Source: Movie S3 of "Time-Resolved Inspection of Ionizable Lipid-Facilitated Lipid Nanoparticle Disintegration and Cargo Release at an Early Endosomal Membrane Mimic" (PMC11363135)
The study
The authors tether individual mRNA-carrying lipid nanoparticles (LNPs, about 140 nm across, with the ionizable lipid DLin-MC3-DMA) through biotin-NeutrAvidin links to a flat, negatively charged supported lipid bilayer (POPC with 6 mol % POPS) on nanoporous silica. They lower the pH of the flowing buffer in steps to imitate endosome acidification and image single LNPs by TIRF microscopy. There are no cells.

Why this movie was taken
It belongs to a series of pH steps, 7.5 to 6.6, 6.0 and then 5.6, and covers the last one, at pH 5.6. The LNPs have already been through the earlier steps. The single panel shows LNP fluorescence in green, most likely the lipid dye Rhod-DOPE carried by the LNPs (the caption does not name the channel); the mRNA label Cy5 is probably not shown. Frames are about 0.3 s apart; the printed clock runs from 0.0 to 123.6 s. Scale bar 5 µm.

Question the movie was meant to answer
Does the fluorescence of individual tethered LNPs change at pH 5.6, and if so, in which ones, when and how?

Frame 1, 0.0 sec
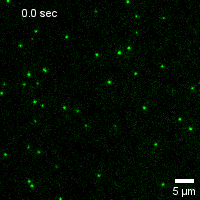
Single mRNA-loaded LNPs sit tethered by biotin-NeutrAvidin links to a supported bilayer whose POPS gives it negative charge, a pared-down stand-in for the early endosomal membrane with no cells or proteins beyond the linker. The working part is the ionizable lipid DLin-MC3-DMA: from other work, its apparent pKa in LNPs is about 6.4, so it is largely neutral at pH 7.5 and mostly protonated by pH 5.6. Protonated MC3 should be drawn to anionic POPS, and the mixed lipids tend to favour non-bilayer structures, which could let an LNP fuse with the membrane and free its mRNA. In cells only a small percentage of the dose is thought to escape this way. Fusion should spill the LNP's lipid dye (probably Rhod-DOPE) into the bilayer, perhaps with a brief rise from dequenching or closer approach to the TIRF surface; detachment or bleaching could also dim a spot.

At the start, roughly forty LNPs remain as separate, compact spots over a dark bilayer, so these particles have kept much of their labelled lipid through the earlier pH steps. Their brightness varies severalfold, probably reflecting differing size, dye load or earlier partial loss. One frame cannot show whether acid has reached them yet.

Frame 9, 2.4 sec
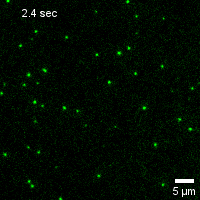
The LNPs hold together over these first 2.4 s: every clear particle is still present at about its starting brightness, and the faintest ones only flicker at the level of the noise. None flares, loses its signal or gains a spreading halo. Labelled lipids in a bilayer of this composition diffuse at about 3.4 µm²/s (PMC9798854), so a full fusion should show as a halo a few micrometres wide within a few tenths of a second, and no particle shows one. Slow leakage of a little dye could still go unseen.

The particles also stay in place, although 2.4 s is too short to say much about their mobility. In related work, LNPs on NeutrAvidin tethers drift slowly over a fluid bilayer at pH 7.4, and their median diffusivity falls by almost 90% at pH 6.0, where protonated MC3 is drawn to the anionic membrane (PMC12673520). Such attraction, left from the earlier pH steps, is therefore probably what pins particles here, more than the tethers themselves. The quiet could mean that the pH 5.6 buffer has not yet arrived, or that protonation alone does not trigger immediate fusion; this interval cannot separate the two.

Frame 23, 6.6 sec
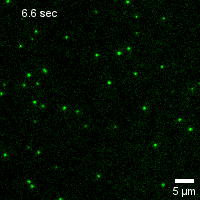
One LNP, near the right edge of the field, abruptly gives up most of its labelled lipid while its neighbours keep theirs. It is still at full brightness at 6.3 s, but by 6.6 s only about 40% of its light remains at the same site. A weak haze about 2 to 3 µm wide surrounds it, close to the noise but brighter than chance fluctuations there. No clear flare precedes the drop, though a very brief one could be missed.

The likeliest reading is partial fusion: protonated MC3 pairs with POPS, the contact breaks down, and dye escapes into the bilayer, where it dilutes quickly. Bleaching should be gradual in a particle carrying many dyes and should affect neighbours too; clean detachment should leave nothing behind and no haze, though a fragment could remain tethered. Whether mRNA escaped is not visible here.

The other clear LNPs stay compact and fixed, so this is a single-particle response, not a synchronized one. It hints that acid may have arrived, but one event cannot prove it.

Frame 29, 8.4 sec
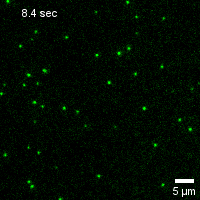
The LNP that lost most of its lipid signal has stopped losing it. Over the next 1.8 s a remnant of about 40% of its original light stays at the same site, flickering only at noise level. The weak haze around it lasts until 6.9 s and can no longer be made out by 7.2 s. Dye released into a bilayer of this kind would spread several micrometres in a second and thin into the background, so the haze and its quick fading both fit fusion, although it stayed close to the noise.

The lasting remnant shows that the loss was incomplete: a fast step, then a plateau. Some labelled lipid probably stays in an unfused core or lipid-mRNA residue still held by the tethers, though a fragment left after the rest broke away would look similar.

No other clear LNP dims, flares or moves, so one particle's collapse does not set off its neighbours. Each LNP probably has its own barrier to fusion, if acid has reached them all.

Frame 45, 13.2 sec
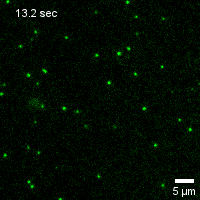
Two LNPs now fuse fully with the bilayer, 4.5 s apart, giving the clearest evidence so far. The first, a dimmer LNP in the left part of the field, is compact at 8.4 s; at 8.7 s a diffuse patch sits in its place, about 1.6 µm wide at half height, which reaches about 3.5 µm by 9.3 s as it fades. The second, a brighter LNP, is compact at 12.9 s and is replaced at 13.2 s by a patch about 2.4 µm wide. Each patch holds at least as much light as its spot did, so the labelled lipid has passed into the membrane and is spreading sideways at about 2 µm²/s or faster. Detachment or bleaching would not leave such patches. Neither site shows a bright core, so both released their dye more completely than the first particle. Protonated MC3 pairing with POPS probably opened the contacts; mRNA release remains unseen.

Between these fusions, near 10.8 s, an LNP on the right side of the field loses roughly a quarter of its light within about half a second and stays at the new level. Partial dye loss is likely, but no clear halo confirms fusion.

A neighbour about 2 µm from the second fusion stays intact as dye spreads around it. The staggered responses and clear halos strengthen the case that acid has arrived.

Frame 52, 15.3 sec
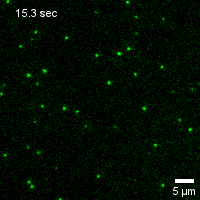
The labelled lipid released by the LNP that fused at 13.2 s keeps spreading through the bilayer until it is too dilute to see. The halo widens to about 4.6 µm at half height by 13.5 s, is barely visible at 13.8 s, and has sunk into the background by about 14.4 s. This outward thinning is what free two-dimensional diffusion predicts, so the dye lipids have joined a fluid, continuous membrane. The growth in width gives a diffusion coefficient of about 2 to 4 µm²/s, in keeping with the 3.4 µm²/s measured by bleaching recovery in a bilayer of the same POPC-POPS composition (PMC9798854).

No compact spot remains at the fusion site, which supports near-complete transfer of this LNP's labelled lipid, as in the 8.7 s fusion and unlike the first particle with its lasting remnant. Any mRNA left there would be invisible in this channel.

The neighbour beside the site keeps its brightness and position, and no other clear LNP fuses or detaches. Halos this short-lived last only a few frames, so a dimmer particle's fusion could still be missed.

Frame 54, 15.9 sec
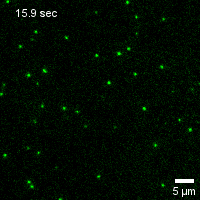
The LNPs rest between fusion events: over these 0.6 s every clear particle keeps its place and roughly its brightness, and none gains a halo. The dimmest particles waver from one reading to the next, but they recover or stay within the noise, so this is not dye loss.

Such a pause is expected. Three losses among roughly forty LNPs in the first 15.9 s amount to about one every five seconds across the whole field, so most intervals this short should contain none. It therefore does not show that the response to acid has stopped. The pattern so far fits rare, independent crossings of a fusion barrier, with most particles still holding their labelled lipid, although acid still arriving or differences between particles could also stagger the events. Three events are too few to tell these apart.

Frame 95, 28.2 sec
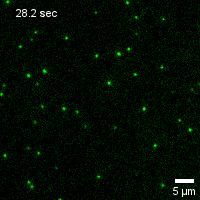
The LNPs keep most of their labelled lipid through a longer pause: over these 12.3 s no clear particle disappears, flares or gains a halo. Even the LNP that sat beside the 13.2 s fusion site is intact, so the dye lipids and any other lipids spilled around it have not provoked a delayed fusion. The faintest particles flicker near the noise, with no lasting step.

Smaller changes do occur. One LNP loses about a fifth of its light near 16.2 s, and a member of a close pair dims by about 15% around 19 s; both then continue at the lower level. A little dye may have escaped, or the particle may have shifted slightly in the thin layer of light above the surface; no clear halo shows which.

With three full or near-full losses in 15.9 s, two or three more would be expected here. If the rate were steady, all three would fall in the first 15.9 of 28.2 s about one time in six, so the gap only hints at slowing. If real, slowing would suggest that a small, fusion-prone subset responded first, leaving LNPs with higher barriers, perhaps through differences in surface PEG-lipid or in contact with POPS.

Most survivors show little steady dimming, which argues against substantial slow leakage or bleaching and makes bleaching still less likely for the earlier abrupt losses.

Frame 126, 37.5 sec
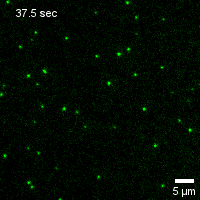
The surviving LNPs keep most of their labelled lipid for another 9.3 s. Every clear particle present at 28.2 s is still at its site at 37.5 s, and no convincing halo appears. One LNP dims by about a fifth over several seconds around 30 s and stays there; unlike the abrupt fusions, this is gradual, so it could be slow dye loss or a small change of the particle's contact with the surface. The dimmest particles waver only within the noise, although a loss from a particle that faint could go unnoticed.

The case for slowing is now somewhat stronger: all three large losses fell in the first 13.2 s, followed by about 24 s without one. If the rate were steady, three events would all fall in the first 15.9 of 37.5 s about one time in thirteen.

If slowing is real, a fusion-prone minority probably went first. The rest tolerate this exposure, so any MC3 protonation so far has not sufficed to fuse them within this time; when the acid arrived remains unknown.

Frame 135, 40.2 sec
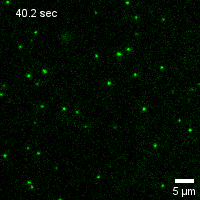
A fourth LNP, in the upper left part of the field, now fuses with the bilayer and ends the long pause. It stays compact, fixed and at its usual brightness through 39.9 s, but by 40.2 s a faint patch about 2.4 µm wide at half height lies where it sat. Reaching that width in 0.3 s or less needs labelled lipid diffusing at about 2 µm²/s or faster, as after the earlier fusions. The patch holds at least as much light as the spot did and no distinct core stands out, so most of the dye has entered the membrane, as at 8.7 and 13.2 s. The particle showed no leakage beforehand, suggesting a barrier crossed suddenly. A brief flare could have been missed, and mRNA release cannot be seen here.

The other clear LNPs keep their labelled lipid and positions. This late event weakens my earlier case for slowing: the response continues, and survivors are not simply resistant. Four losses in 40 s is about one per ten seconds, still compatible with either rare independent fusions or differing barriers.

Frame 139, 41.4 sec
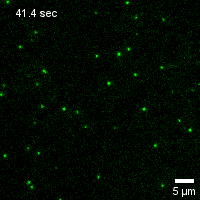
A fifth LNP, one of the brighter particles on the left, abruptly loses most of its labelled lipid while the dye from the fourth finishes dispersing. The fifth is compact and bright at 41.1 s, but at 41.4 s its site is nearly empty. Any haze around it is barely above the noise and carries only about a tenth of the light, relative to its spot, that the three clear fusions put into the bilayer. Dye freely diffusing in the membrane should still have formed an obvious patch 0.3 s after release, so most of this particle probably broke away into the flow. Fusion with dye that escaped detection is not fully excluded.

The fourth LNP's halo keeps thinning and sinks into the noise by about 41.4 s, leaving no core, which supports near-complete lipid transfer.

These two sites lie about 14 µm apart, too far for much spilled lipid to have diffused in under two seconds, so one probably did not trigger the other. The fifth LNP's neighbour, about 4 µm away, remains intact. Five losses in 41 s, unevenly spaced, fit independent events, and my earlier case for slowing now has little support.

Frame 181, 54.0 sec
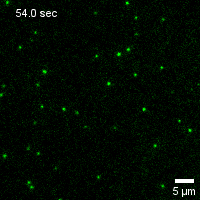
The LNPs return to a quiet state. Over these 12.6 s, every clear particle left after the fifth loss keeps its site and roughly its brightness, and none gains a halo. The dimmest ones only waver within the noise. At the average pace so far, about one loss per eleven seconds, a gap this long would occur by chance roughly one time in three, so it says nothing new about slowing.

A very dim compact spot, about 15% of the original light, stays at the fifth LNP's site. It resembles the remnant of the first particle, but the missing halo makes a tethered fragment left after most of the LNP broke away more likely than an unfused core. A second, dimmer LNP hidden at the same site would look the same. The neighbour 4 µm away remains intact more than 12 s later.

Most of the original forty or so LNPs still hold their labelled lipid at 54 s. The more fusion-prone ones had probably been lost already: in the companion movie of this same field, from an earlier pH step, about 90 LNPs fall to about 40 in two minutes. Those left here are probably the tougher part of the population.

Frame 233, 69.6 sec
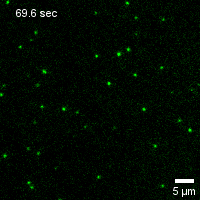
The LNPs stay quiet for another 15.6 s. Every clear particle keeps its site and roughly its brightness, including the close pairs, and no halo appears. The faintest ones, such as those near the right edge, waver within the noise without a lasting step.

This extends the gap since the fifth loss to about 28 s. With a steady rate, five losses would all fall within the first 41.4 of 69.6 s about one time in thirteen. That hints at slowing, but a similar 27 s gap ended with the fourth fusion, so I would not lean on it.

Most LNPs therefore tolerate more than a minute of recording at nominal pH 5.6. If MC3 is largely protonated, as its apparent pKa predicts, charge attraction to POPS alone does not quickly fuse them. Remaining surface PEG-lipid, limited contact area or too little POPS beneath each particle might maintain the barrier; the lipid signal cannot distinguish these, or show whether mRNA has left an apparently intact LNP.

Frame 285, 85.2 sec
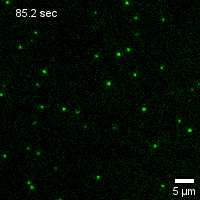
The LNPs remain quiet for another 15.6 s: every clear particle, including the close pairs, keeps its site and roughly its brightness, so no fusion or detachment is evident. The faintest ones near the right edge drop into the noise and reappear, which is not lasting dye loss.

No clear LNP has now been lost for about 44 s. At a steady rate, all five losses would fall in the first 41.4 of 85.2 s only about one time in forty, so slowing, which I set aside after the fifth loss, is again plausible, though I chose that cut-off after seeing the data. Losing five of roughly forty particles barely shrinks the pool, so depletion alone would not explain it. A small fusion-prone subset may have been used up, probably those with less PEG-lipid or better contact with POPS. Alternatively, the change to pH 5.6 may itself have briefly promoted fusion, but its arrival time is unknown.

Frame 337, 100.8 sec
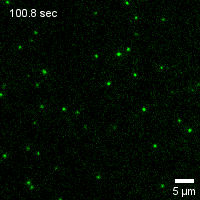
The LNPs stay in their quiet state for another 15.6 s. Every clear particle, including both close pairs, is still at its site with most of its labelled lipid, and the faintest ones only waver within the noise. One bright LNP dims by roughly a tenth near 88 s and stays there without a halo. A full fusion would have left a lasting loss even if its halo was brief, so none of the clear particles fused.

The gap since the fifth loss is now about 59 s. At a steady rate, all five losses would fall in the first 41.4 of 100.8 s only about one time in eighty-five, so slowing is now the better reading, though it still rests on five events. The response looks like a small early-responding minority, with roughly seven in eight LNPs left behind. Those survivors probably face a higher barrier, but a brief destabilization around the acid change, followed by relaxation of their lipids or surface contacts, would give the same plateau. The typical survivor has lost only about a tenth of its light since the start, and a few have lost a fifth or more. Wholesale slow leakage is therefore unlikely, but minor lipid loss or bleaching is not ruled out, and none of this reports on their mRNA.

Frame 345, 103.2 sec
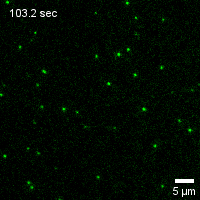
The LNPs remain in their quiet state. Over these 2.4 s every clear particle, including both close pairs, keeps its site and its labelled lipid. The faintest ones, such as those near the right edge, dip into the noise and recover, and no halo appears, so no fusion or detachment is evident.

The interval adds little by itself: at the movie's average pace, now about one loss per twenty seconds, a gap this short would usually contain none. It does extend the plateau since the fifth loss to about 62 s, in keeping with a small early-fusing minority and a majority whose contact with the POPS bilayer stays stable at this pH. Whether those survivors face a higher barrier, or the acid change only briefly promoted fusion, remains open.

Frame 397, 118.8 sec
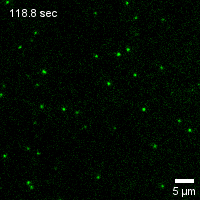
An LNP at the top edge of the field loses about 30% of its light within roughly half a second near 113.7 s, then stays at the lower level at the same site. No halo accompanies the drop, so this is probably partial loss of labelled material: a small lipid transfer too dilute to see, a piece breaking away, or one of two unresolved particles leaving. Another bright LNP dims by about a tenth near 108 s. These steps are smaller than the five large losses, but they show that survivors are not completely inert.

Otherwise the LNPs stay quiet. Every clear particle, including both close pairs, is still at its site as a compact spot with no halo, so none has fused fully or detached. A few particles on the right look dimmer at 118.8 s, but by no more than the usual flicker from one reading to the next.

The plateau since the fifth large loss is now about 77 s. At a steady rate, all five would fall in the first 41.4 of 118.8 s only about one time in two hundred, though I chose that cut-off after seeing the data. Large losses therefore seem concentrated in a small early-responding minority. MC3 protonation may be necessary for fusion, but nominal pH 5.6 is evidently not sufficient for most LNPs here on this timescale.

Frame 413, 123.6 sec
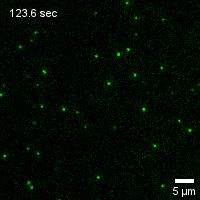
A sixth LNP, at the upper left corner of the field, ends the long plateau by abruptly losing its labelled lipid. It is compact and clear at 119.4 s but gone by 119.7 s, and it does not return by 123.6 s. No remnant or clear halo is seen. The three clear fusions each showed an obvious patch within 0.3 s, so detachment is the likelier reading here, although the particle sat at the field's edge and part of any halo would be out of view.

The dimmer particles on the right are back near their usual brightness, so their dip was flicker. The other clear LNPs stay in place.

This late event shows that survivors can still be lost, though large losses remain weighted toward the first 41 s. By the end, about six of roughly forty LNPs have lost most or all of their signal, each in an abrupt, isolated step, and a few more have dimmed by up to about 30%. Clear halos establish fusion for three of the six. Most keep the greater part of their labelled lipid, so nominal pH 5.6 permits fusion without forcing it on this timescale; mRNA release remains untested.

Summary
MRNA-loaded LNPs are tethered to a POPS-containing bilayer. At pH 5.6 their MC3 should be mostly protonated and attracted to POPS, which can open a contact through which LNP lipids enter the membrane. Forty-odd particles began as compact, fixed spots, and six lost most or all of their labelled lipid, each abruptly and alone. The first dropped at 6.6 s within a weak haze, leaving about 40% of its light as a lasting remnant. The second, at 8.7 s, the third, at 13.2 s, and the fourth, at 40.2 s, fused: each spot became a patch that widened and thinned away over about a second, as lipid diffusing at about 2 to 4 µm²/s would. The fifth fell at 41.4 s to a very dim remnant with almost no haze. The sixth disappeared between 119.4 and 119.7 s without a clear halo. A few others dimmed by 10 to 30%, in small steps (for example near 10.8 and 113.7 s) or gradually. The remaining LNPs stayed in place, typically keeping about nine-tenths of their light. The mRNA was probably not imaged.

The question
Partly answered. Yes, fluorescence changes at nominal pH 5.6, but large changes occur in only about six of forty-odd LNPs, at scattered times, as sudden losses without a resolved flare. The frames at 8.7, 13.2 and 40.2 s show it best: a compact spot becomes a spreading halo that holds at least as much light, strong evidence for fusion. The 6.6 s loss is probably partial fusion. The 41.4 and 119.7 s losses look more like detachment, because no comparable halo formed. Comparing 0.0 with 123.6 s shows that most LNPs survive. In the companion movie of the same field at an earlier pH step, about 90 LNPs fell to about 40 in a similar time, so most losses had already happened. This fits related work, where fusion of comparable LNPs has its midpoint near pH 5.9 and total fusion is about 40% (PMC12673520). The movie cannot show when acid arrived, why these particles respond, or whether mRNA escapes.

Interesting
1. Fusion may be complete or partial. The first LNP left a lasting remnant within a haze, and several others lost only a fraction of their light in one step, whereas the three clear fusions left no core. An unfused lipid-mRNA residue is possible, but so is a broken fragment, especially for the halo-free 41.4 s loss; confidence is low to moderate. Imaging Cy5 and lipid dye simultaneously would help.

2. Fusion does not visibly spread. The neighbour about 2 µm from the 13.2 s fusion survived to the end, although released lipid passed beneath it. This suggests that each particle's own contact sets its barrier. One clear case gives moderate confidence. Denser tethering and neighbour-distance statistics could test it.

3. Large losses may slow with time. Five of six fell in the first 41.4 s; a steady rate would put at least five there about one time in fifty, but I chose that cut-off afterwards. A fusion-prone subset or brief destabilization by the acid change could explain it. POPS itself begins to take up protons below about pH 6 (PMC12673520), which could also weaken the attraction that drives fusion; confidence is low. Many repeats with a bilayer pH reporter, varied PEG-lipid, an anionic lipid that keeps its charge, and a constant-pH control would distinguish these.

